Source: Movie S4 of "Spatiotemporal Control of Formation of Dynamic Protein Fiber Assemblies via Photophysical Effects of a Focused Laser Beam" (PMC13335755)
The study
The authors focus a continuous near-infrared laser (1064 nm) into droplets of purified porcine brain tubulin, with no cells present, and image the solution around the focus. The laser can both exert optical trapping forces and heat the water locally.

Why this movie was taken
It is the transmission (bright-field type, greyscale) view of the low-concentration condition, 0.2 µM tubulin in water-based buffer with GTP; the reported critical concentration for microtubule growth is about 15 µM at 20 °C. No kinesin or ATP is listed for this condition. A small fraction of the tubulin carries Alexa 488, but fluorescence is not shown here. The 1.0 W laser is focused on the top air/solution surface of a droplet on a glass coverslip. Single panel. The printed clock, apparently min:s, runs from -01:00 to 09:02, about 2.5 s per frame; by the paper, the laser is on from 0 to 300 s (05:00). No scale bar is visible in the frames supplied. Horizontal bands may be imaging artefacts.

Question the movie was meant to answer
What, if anything, changes in this dilute tubulin solution before, during and after focused laser irradiation?

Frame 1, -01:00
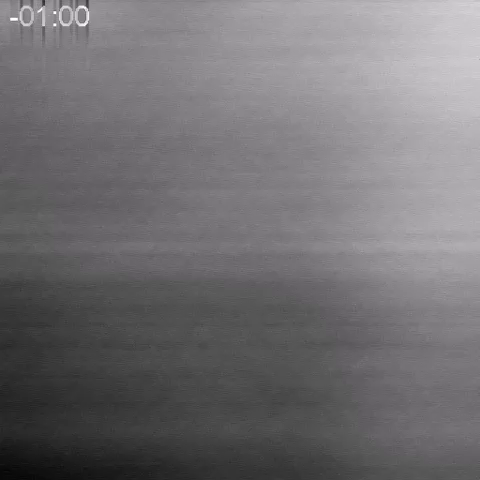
The system is purified brain tubulin in buffer, with no cells, motors or centrosomes. Each αβ-tubulin dimer is about 8 nm long and binds GTP. Above a critical concentration, dimers add end to end and side by side to form 25 nm microtubules, and GTP hydrolysis after incorporation later makes that lattice prone to disassemble. At 0.2 µM, this solution sits roughly 75-fold below the reported 15 µM threshold, so any nucleus that forms should lose dimers faster than it gains them.

The experiment asks whether a laser focused at the air/solution surface can overcome that deficit locally. Optical forces might gather protein there, although a single dimer is a very weak target for trapping. Heating could also act: tubulin assembly is known to be favoured by warmth, but strong heating denatures and aggregates the protein, and it can drive flow or evaporation at the surface.

One minute before irradiation, the tubulin is probably dispersed as dimers and perhaps small oligomers, since the solution shows no distinct filaments, cluster or dense region, only uneven illumination and banding. Transmission contrast depends on refractive index and scattering, so dimers, and probably isolated microtubules too, would go unseen; this baseline excludes only large, dense assemblies.

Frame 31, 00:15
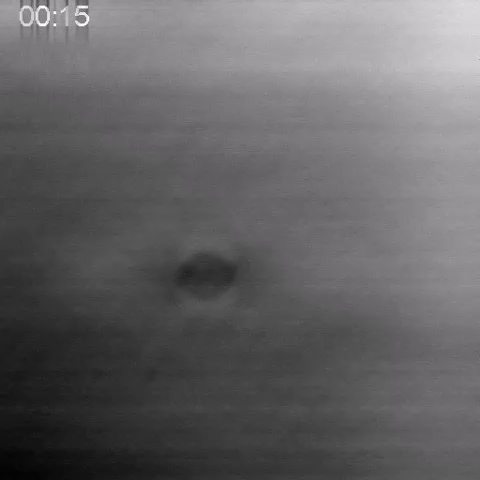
A compact body containing tubulin has formed within about 15 s of laser onset. The solution stays featureless until 00:08; at 00:10 a small dark oval appears, presumably at the focus, and by 00:15 it is about half as wide again, with a faint paler surround. Labelled-tubulin fluorescence from what appears to be the same run rises at this spot over the same seconds, so protein is collecting there and the contrast is not only a heated or deformed surface acting as a lens.

Optical forces may hold oligomers or clusters better than single dimers, while warm surface flow and adsorption to the air/solution interface could deliver more protein than diffusion alone from 0.2 µM. Local concentration might then exceed the assembly threshold, but no filaments are resolved, so a disordered or heat-denatured aggregate is equally possible.

The delay of 8–10 s also suits accumulation, since local heating should settle within seconds. Continued growth, or persistence after 05:00, would favour assembled material.

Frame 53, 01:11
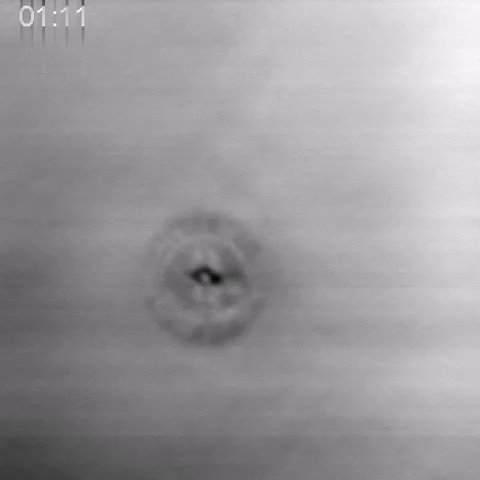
The assembly at the focus keeps growing and becomes structured, as expected if tubulin is being gathered there. The dark oval becomes a rounder disk by 00:25 and is about two and a half times its 00:15 width by 01:11, growing more slowly later on. Local water heating should level off far faster than this, though slow evaporation or surface deformation could still contribute.

A core appears suddenly between 00:27 and 00:30 and a ring surrounds it by 00:35; just before 01:11 the core turns abruptly into a strongly contrasted, crooked dark spot. Labelled tubulin in the same run is dimmer in the core than around it, by more than half at 01:11, while the surrounding disk brightens. The core is therefore probably a tubulin-poor void or bubble, or overheated, denatured or bleached protein, and not the densest packing.

At 0.2 µM, supplying such a body probably requires protein swept in by convection or collected from the interface. Gold particles trapped at a glass/solution interface can outgrow the focus as trapped material scatters laser light outward (PMC9464242), and that may be happening here. The rim is mottled by 01:11, suggesting uneven packing, though the smooth rings could be partly diffraction. No filaments are resolved.

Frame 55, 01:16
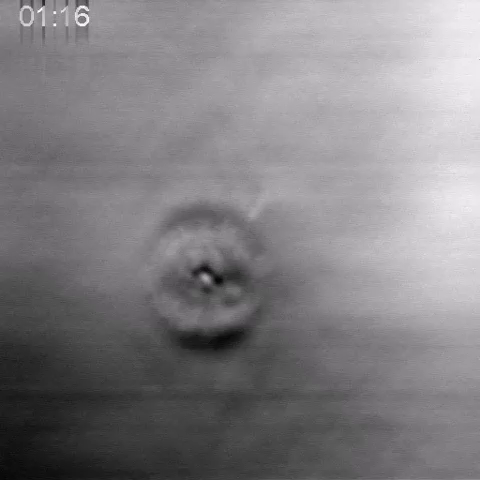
The assembly holds together without clearly widening over these 5 s, while the way it bends light changes quickly. Dark arcs deepen on opposite sides of its rim and the core gains a bright centre, but the shading of the whole field shifts too. A tilt or height change of the heated droplet surface, or a focus drift, therefore explains this better than a burst of tubulin addition; the core's contrast depends on the optics and says little about how much protein it holds.

The core's crooked outline and the pale patch beside it keep their places through the change. This suggests a cohesive, gel-like or solid body, or a skin at the interface, rather than freely mixing fluid.

A short pale streak now projects outward from the rim. It could be a microtubule bundle, a strand of aggregate or a crease in a surface film; if it persists or lengthens, an optical fluctuation becomes less likely.

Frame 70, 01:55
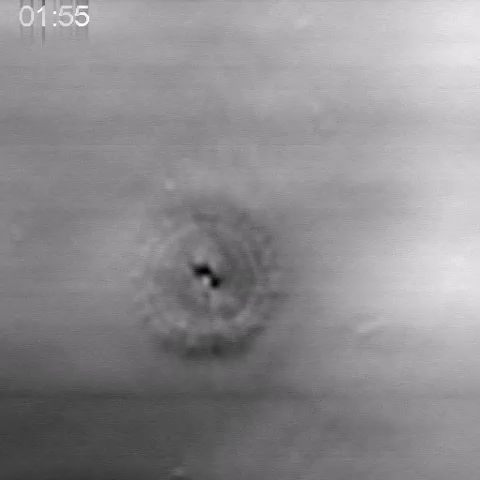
The assembly is still spreading, by about a fifth in width by 01:55, and its smooth rim has become a coarse, serrated fringe. An irregular growing edge suggests clumps or bundles of tubulin adding around the periphery. Fine, roughly concentric and radial texture now appears in the outer zone, though diffraction may contribute and microtubules are still not resolved.

From about 01:45 the body also begins to turn, by some 15° clockwise by 01:55. The core, inner texture and fringe rotate by similar amounts, as expected of one cohesive body floating at the surface. Uneven surface flow or light scattered from the lopsided core could supply the torque.

The pale streak I suggested might project from the rim is instead a separate object. It drifts steadily outward until about 01:48, while a second short streak moves away on another side. Motion in two directions argues against stage drift and for radial outward flow, or a surface film pushed outward by the growing body. A warm centre would lower surface tension and drive such flow, with return flow beneath probably resupplying tubulin. The streaks may be microtubule bundles or aggregate fragments; whether they broke off the rim is unclear.

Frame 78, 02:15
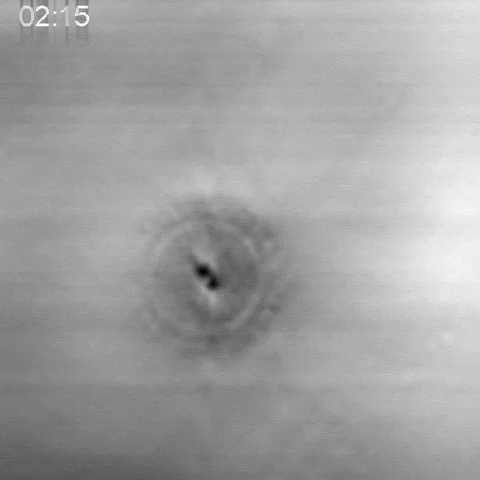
The assembly is still widening, though slowly enough to miss by eye, while the solution around it keeps flowing. The edge of the labelled tubulin in the same run advances by about 8% over these 20 s with no plateau, so arrival still outpaces loss. Fluorescence within the disk, which rose steeply at first, now increases only slowly: added tubulin mainly spreads the body sideways at the surface instead of making it much denser or thicker.

The clockwise turn finishes by about 02:05 after a further 5° or so. Inside, a smoother disk bounded by a pale ring becomes distinct from the coarse outer fringe, especially by 02:12. This could mean a difference in height or packing between an inner zone and looser peripheral clumps or bundles, though tubulin fluorescence shows no step at the ring, and a focus change could sharpen it. The core stays two-lobed; its paler flanks are probably optical.

Small particles and a short streak continue outward on several sides, faster than the edge advances, so heat-driven surface flow explains them better than pushing by growth. Such flow probably recirculates dilute tubulin past the focus. No microtubules are resolved.

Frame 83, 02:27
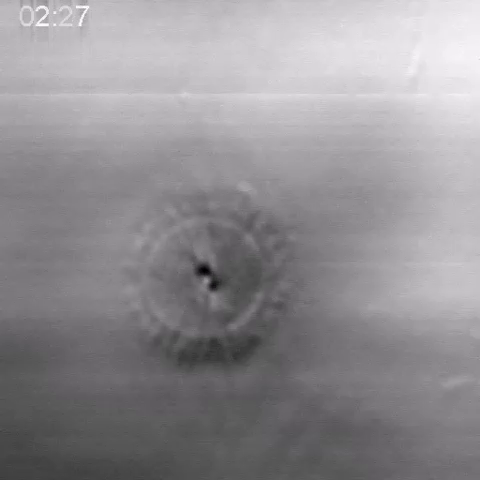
The assembly spreads at an undiminished pace: by 02:27 the tubulin edge and the inner pale ring are each about 4–5% wider than at 02:15. The two-lobed core keeps its size, place and orientation, which argues against simple drift or magnification, though defocus could still shift the ring somewhat. Edge and ring enlarging in step suggests the whole disk spreads together.

The fringe now shows clearer radial teeth. These could be bundles or clumps growing outward, or radial wrinkles or cracks in a stiff surface film; filaments are not resolved. Its darker lower side at 02:27 coincides with a field-wide shading change and need not mean denser protein.

A pale fragment at the rim creeps outward, while particles and streaks farther away move outward faster than the edge advances. That further favours surface flow over pushing by growth. The fragment may be detaching from the rim, but its origin is unclear.

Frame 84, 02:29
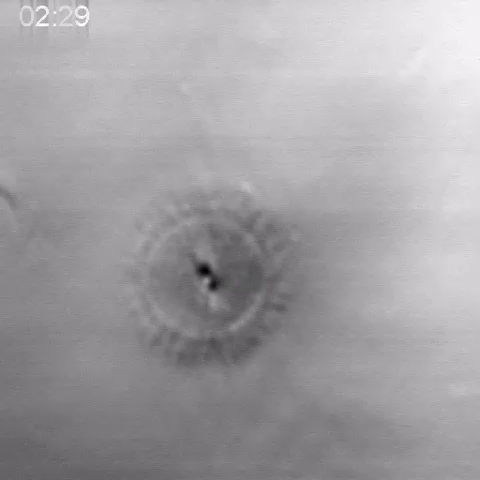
The assembly does not visibly grow over these 2.5 s; the laser-held body keeps its edge, inner ring and two-lobed core in place. The field's shading evens out and the dark lower side fades to match much of the rest of the fringe, which supports reading that darkness as uneven illumination, not denser tubulin. The radial teeth keep their positions through this change, so they are more likely real relief or packing in the fringe, whether clumps, bundles or wrinkles in a film, than a lighting effect.

The pale fragment stays essentially at the rim, perhaps still attached, while a small particle beyond it shifts slightly outward, consistent with continuing surface flow.

A curved, dark strand-like object now appears at the field's edge, far from the assembly. It fluoresces in the labelled-tubulin view of the same run, so it is probably a tubulin bundle or aggregate and not stray debris. It may have been carried in at another depth, possibly by return flow, but one frame gives no direction of travel.

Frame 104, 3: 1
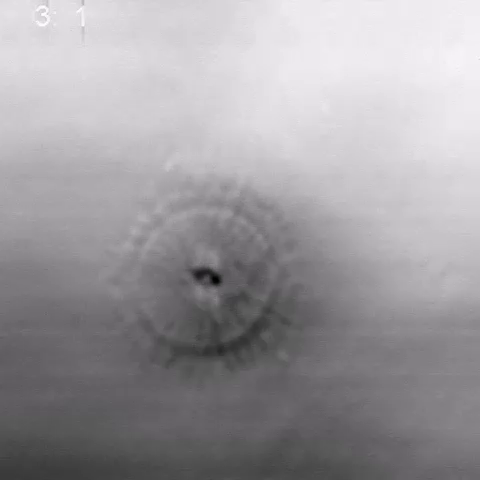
The assembly keeps widening and turns again, now the opposite way, as expected of a cohesive body floating at the surface. By 03:21 (the printed clock is partly washed out) the inner ring is about 12% wider and the tubulin edge about 15%. From about 02:45 the fringe swings some 40° counterclockwise; the two-lobed core appears to turn somewhat less, about 30°, as its outline also changes. The pale fragment travels a similar angle around the rim while creeping outward. A particle beside the fringe initially circles the same way, so the surrounding fluid or surface film may share the motion. Because the earlier turn was clockwise, shifting surface flow is a likelier driver than a fixed optical torque; remodelling of the core remains possible.

The zone inside the ring, smooth before, gains dark patches and radial texture, particularly on one side. Tubulin clumps or bundles, or wrinkles in a film, may be developing there, but the darker lower ring partly follows field shading.

Distant particles still leave outward, consistent with surface flow. The dark strand was only a brief visitor, giving no support for return flow.

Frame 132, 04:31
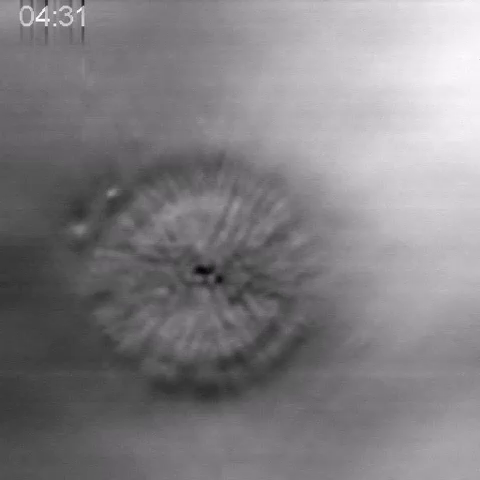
The assembly is now radially ordered almost throughout, after nearly a fifth more widening by 04:31. Its area grows at a steady rate, which suggests a constant supply of tubulin spreading into a layer of roughly constant density. Until 04:19 a pale ring still separated inner disk from fringe; by 04:31 fine striations run from near the core almost to the edge, crossing where the ring lay. Labelled tubulin also runs without a step across the ring, so a ring of focus or surface height is likelier than a compacted inner zone. The texture strengthens by 03:45, fades, then returns, so focus affects its visibility, but its repeated geometry suggests real radial structure.

The striations could be tubulin bundles growing or flow-aligned outward from around the tubulin-poor core. A polarised-light view, apparently of the same run, shows opposed bright quadrants in this interval, which fits radially aligned filaments. In evaporating droplets of far more concentrated tubulin, microtubules align radially without motors (PMC7147791). Oriented wrinkles in a protein film are less likely but not excluded.

The turn continues about 14° counterclockwise until 03:45, swings back about as far by 04:20, then reverses again, so the body rocks; its core's apparent split at 04:31 may be optical. Distant particles still move outward, whereas two near the rim retreat slowly as the edge advances.

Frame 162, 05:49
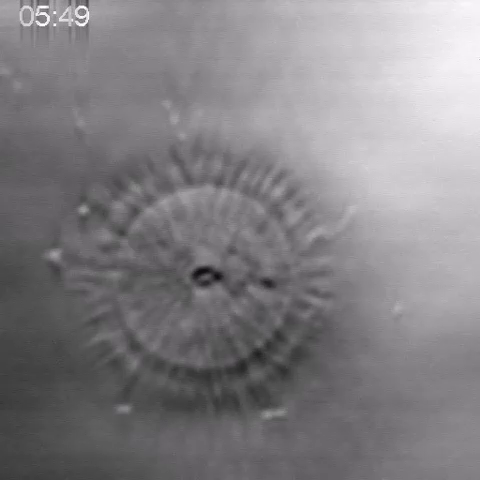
The assembly not only outlives the reported 05:00 switch-off but keeps growing, which strongly favours accumulated material over a heated-water lens. At 05:49 the core, radial striations and toothed fringe remain, and the inner disk and tubulin edge are each nearly a tenth wider than at 04:46. The area grows at about the same rate before and after 05:00.

Such uninterrupted growth is puzzling if laser forces and heat were feeding it. Tubulin already concentrated at the surface may go on adding for a while, or the spreading layer may relax outward; alternatively the laser may have stayed on longer here, since nothing in this view marks it. Isolated, dynamic microtubules would be expected to disassemble in 0.2 µM tubulin once conditions return to normal, so survival alone does not yet show special stability.

The pale ring returns as the striations soften, consistent with a focus-dependent feature. The core looks like a dark outline with a pale centre, and labelled tubulin is weakest there, which suits a cavity or bubble. Nearby particles creep outward at similar rates across 05:00, so any change in flow there is small. A wavy strand instead moves inward and reaches the fringe by about 05:35; it could be a bundle or aggregate.

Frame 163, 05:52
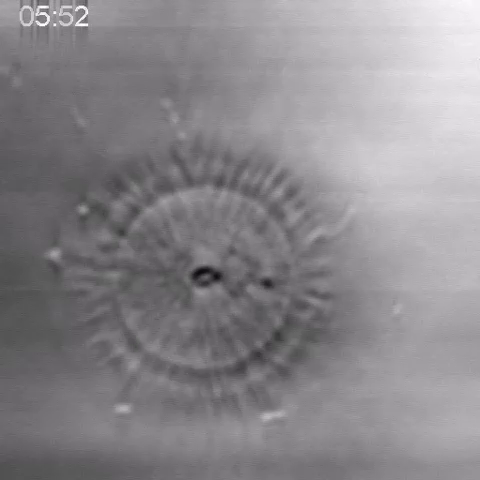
The assembly does not visibly change over these roughly 3 s, so the tubulin body is holding its form almost a minute after the reported switch-off. The hollow-looking core, the smaller dark spot beside it, the inner ring and the individual fringe teeth all stay in place. The lower fringe loses some darkness as the field's shading shifts, which is not evidence that protein is leaving.

So short an interval is a weak test of either stability or growth: at its recent pace the edge would advance by only about half a per cent, and a shrinking bundle would also lose too little to see. The continued widening since 05:00 is more telling. It means assembly or spreading still outpaces loss, so the body has not yet been tested under conditions in which it shrinks, and persistence so far cannot separate microtubule bundles from irreversible aggregate.

The wavy strand remains against the fringe, perhaps stuck there. Nearby fragments barely move, with at most a slight outward shift, consistent with slow residual flow or film spreading.

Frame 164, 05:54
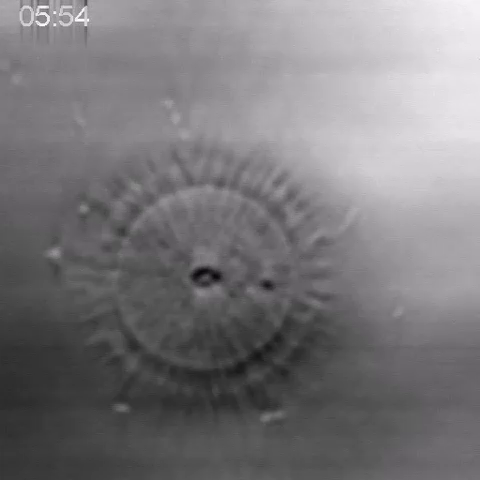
The tubulin assembly again holds its form over these 2.5 s, almost a minute after the reported switch-off. The hollow-looking core, the smaller dark spot, the inner ring and individual fringe teeth keep their places. The lower half of the field darkens, but the open solution darkens along with the fringe, so this is a shift in illumination and not new protein condensing there.

If the laser is indeed off, contacts within the body must now hold it together, either lateral links between bundled microtubules or the sticky contacts of denatured protein. That remains conditional, because the edge was still advancing over the preceding minute at its earlier pace. Fraying, shrinkage or loss of labelled tubulin later would point to depolymerisable filaments, while an unchanged body would favour stabilised bundles or irreversible aggregate.

The wavy strand stays against the fringe. Nearby fragments shift outward at most barely, no more than expected from the slow residual flow or film spreading already suggested.

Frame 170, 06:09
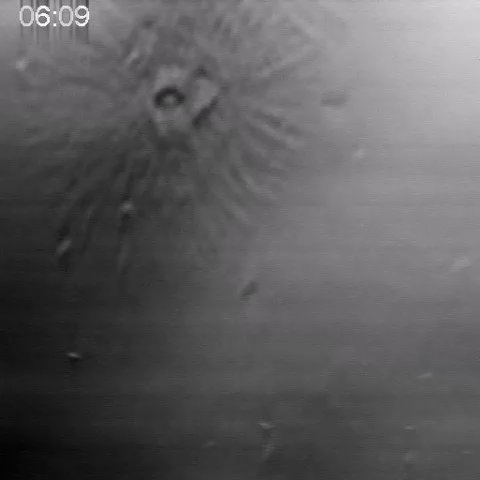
The tubulin assembly is still present at 06:09, more than a minute after the reported switch-off, with its radial strands visible. It holds its form until 06:02. From 06:04 the view changes abruptly, and by 06:09 the whole body lies elsewhere with neighbouring fragments shifted broadly alongside it. A stage move with refocusing is the likeliest cause, though motion of the droplet surface could contribute. The doubled core at 06:04 and 06:07 fits motion during a slow image scan, not the core dividing.

Labelled tubulin in the same run still covers the body, but looks dimmer at 06:09 than at 06:02. Refocusing could do this, so it is only a possible first sign that tubulin is leaving. If the laser spot were still active, this move would also carry the body out of it.

The new view shows long, slightly curved strands radiating from around the core, and the pale inner ring is gone, as expected of a focus-dependent ring. The radial order persists, which fits an aster-like array of tubulin bundles, but wrinkles in a film of denatured protein remain possible. The strands' greater reach on one side may reflect focus, not growth. The core keeps its pale centre beside an angular body, perhaps a cavity or dense aggregate.

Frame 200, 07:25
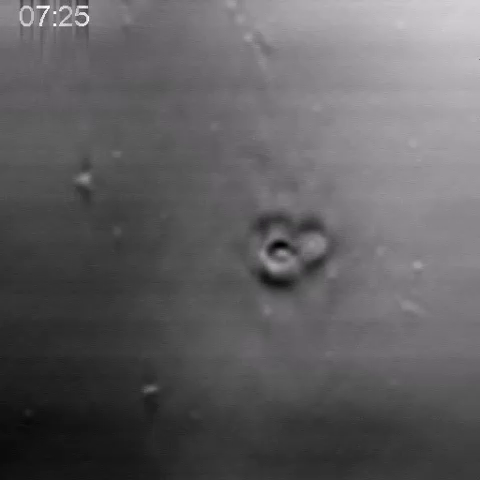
The broad tubulin disk is lost, and only the core persists almost two and a half minutes after the reported switch-off. In the same run, labelled tubulin still spans the disk at 06:19 at about a quarter of its 06:02 signal, then shrinks to the core alone by about 06:36, when roughly one per cent of the signal remains. The radial strands vanish from this view over the same seconds: by 06:21–06:24 only a compact, mottled body shows, which blurs into a pale patch before the core returns at 07:00 with its ringed lobe and neighbouring lobe.

Focus changes contribute to the blur, but they do not explain why the disk and its fluorescence stay absent once the core and surrounding particles are sharp from 07:00 to 07:25. Bleaching is also unlikely, because the disk stayed bright through minutes of earlier imaging. Depolymerisation is the likeliest reading: microtubule bundles should shed dimers into cool 0.2 µM tubulin, whereas denatured protein should not dissolve in half a minute. In other work, radial microtubule arrays disappear on cooling and return on rewarming (PMC7147791).

The core keeps a weak, steady tubulin signal, so it may contain heat-denatured aggregate, although its smooth, pale-centred lobes could also be bubbles. From 07:00 the core and nearby particles shift together, which fits stage or droplet-surface drift, with no sign of renewed growth.

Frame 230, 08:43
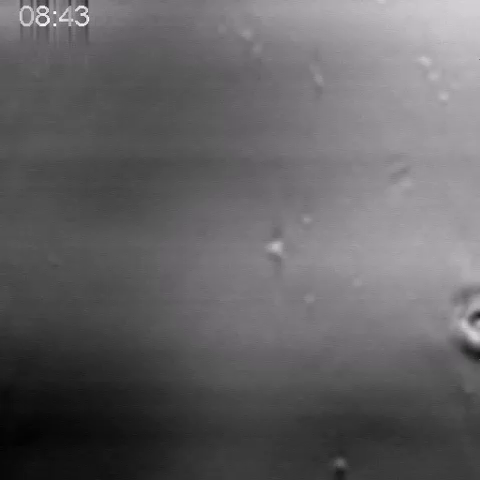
The core stays intact more than three minutes after the reported switch-off, well after the disk of labelled tubulin has gone. Dense packing or irreversible, perhaps heat-denatured, aggregate would explain that better than dynamic microtubules, and a bubble or surface dimple with tubulin around it is also possible. Its dark-centred lobe keeps its size and shape throughout, and the paler neighbouring lobe does so until it passes out of the field; the core is cut off at 08:43 because it is leaving the view, not dissolving.

The body is being carried, not moving itself. After a slow start to about 07:37, the core and surrounding particles shift together by nearly the same distance and direction, with their spacing changing at most a few per cent. That fits stage drift, or a drifting droplet surface with material held in a film, and leaves little sign of directed flow toward or away from the core.

Faint pale patches and streaks lie beside the core, clearest around 08:04–08:16. They move with it, and two patches look like dim copies of the two lobes, so an out-of-focus or reflected image is likely. They are weak evidence for surviving strands, since tubulin fluorescence is confined to the core.

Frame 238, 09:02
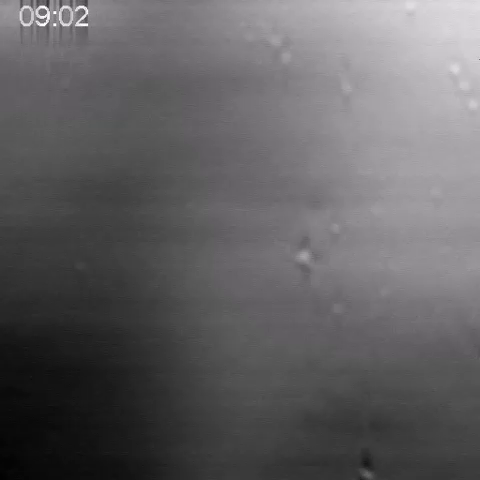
The core leaves the field still intact, so its final fate is unrecorded. Its visible part keeps a sharp, ringed outline until about 08:50, nearly four minutes after the reported switch-off, then slides out of view by 09:00 without blurring or shrinking first.

The particles left behind shift together by almost the same distance and keep their spacing. This again fits stage drift or a drifting surface. Their fixed arrangement suggests they sit in a cohesive film or are stuck to a surface, since free particles would wander relative to one another. A faint, blurred object, probably the same one throughout, moves against this drift, so liquid at another depth may still be moving; my comment about little directed flow applies only to the particle layer.

No new assembly nucleates here, as expected for 0.2 µM tubulin without the laser. Overall, irradiation gathered a large, radially textured tubulin disk that later disappeared within about half a minute, and a small core that lasted. The lost disk behaves like depolymerisable microtubule bundles; the core could be denatured aggregate or a bubble, which this view cannot tell apart.

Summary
Tubulin dimers at 0.2 µM are far too dilute to sustain microtubules, and the solution is featureless at -01:00 and until 00:08 of irradiation. From 00:10 a body forms, presumably at the focus. Labelled-tubulin fluorescence in a companion movie with the same clock rises at the same spot, so the body contains tubulin. A core appears abruptly by 00:30 and is poorer in labelled tubulin than the disk around it. The disk first brightens as it spreads, then widens at nearly constant density, its area growing at a steady rate; by 05:54 it is roughly 1.7 times wider than at 01:55. Warm surface flow probably feeds it dilute protein while optical forces may hold clusters. Particles moving outward support flow. The body turns clockwise between about 01:45 and 02:05, then counterclockwise from 02:45 to 03:45, and rocks afterwards. By 04:31 it is radially striated.

Growth continues without a break past the reported 05:00 switch-off. After an abrupt displacement at 06:04 the disk and its fluorescence disappear by about 06:36, probably by depolymerisation. A small core stays sharp until about 08:50 and has drifted out of view by 09:00.

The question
Mostly answered for what changes, less for why. Before irradiation (-01:00) no assembly is visible. During it, a tubulin-containing body appears at 00:10, widens and becomes radially textured (01:55, 03:21, 04:31). Afterwards it persists and still grows (05:49), then loses its disk between 06:04 and 06:36, leaving the core.

Accumulated tubulin is established by the fluorescence companion, not by this transmission view alone. A polarised-light companion, apparently of the same run, shows opposed bright quadrants, which favours radially aligned microtubule bundles in the disk. Individual filaments are not resolved, this view does not mark when the laser is off, and no protein-free control was examined. Refocusing overlaps the loss, but the disk stays absent once the core and particles are sharp again (07:25).

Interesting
1. Radial order arises with no motor listed. In evaporating droplets of far more concentrated tubulin, microtubules also align radially without motors (PMC7147791), so growth or flow outward from the centre is plausible. Confidence in the radial order is high, in microtubule identity moderate. Electron microscopy, and GDP-tubulin or nocodazole, would test it.

2. Core and disk are different materials. The core is tubulin-poor during growth yet survives, while the tubulin-rich disk vanishes within about half a minute. A depolymerisable disk around a bubble or heat-denatured centre would explain this. Confidence is moderate because focus changed during the loss. Fluorescence z-stacks at a fixed position, with cooling and rewarming, would separate the two.

3. The disk kept adding area at the same rate for about a minute after the reported switch-off, and disappeared only after the body was displaced. Either protein stored at the surface went on assembling or spreading, or the laser acted longer than stated. Confidence in the continued growth is high, in its cause low. A laser marker in the recording, and switch-off at several times without moving the stage, would test it.

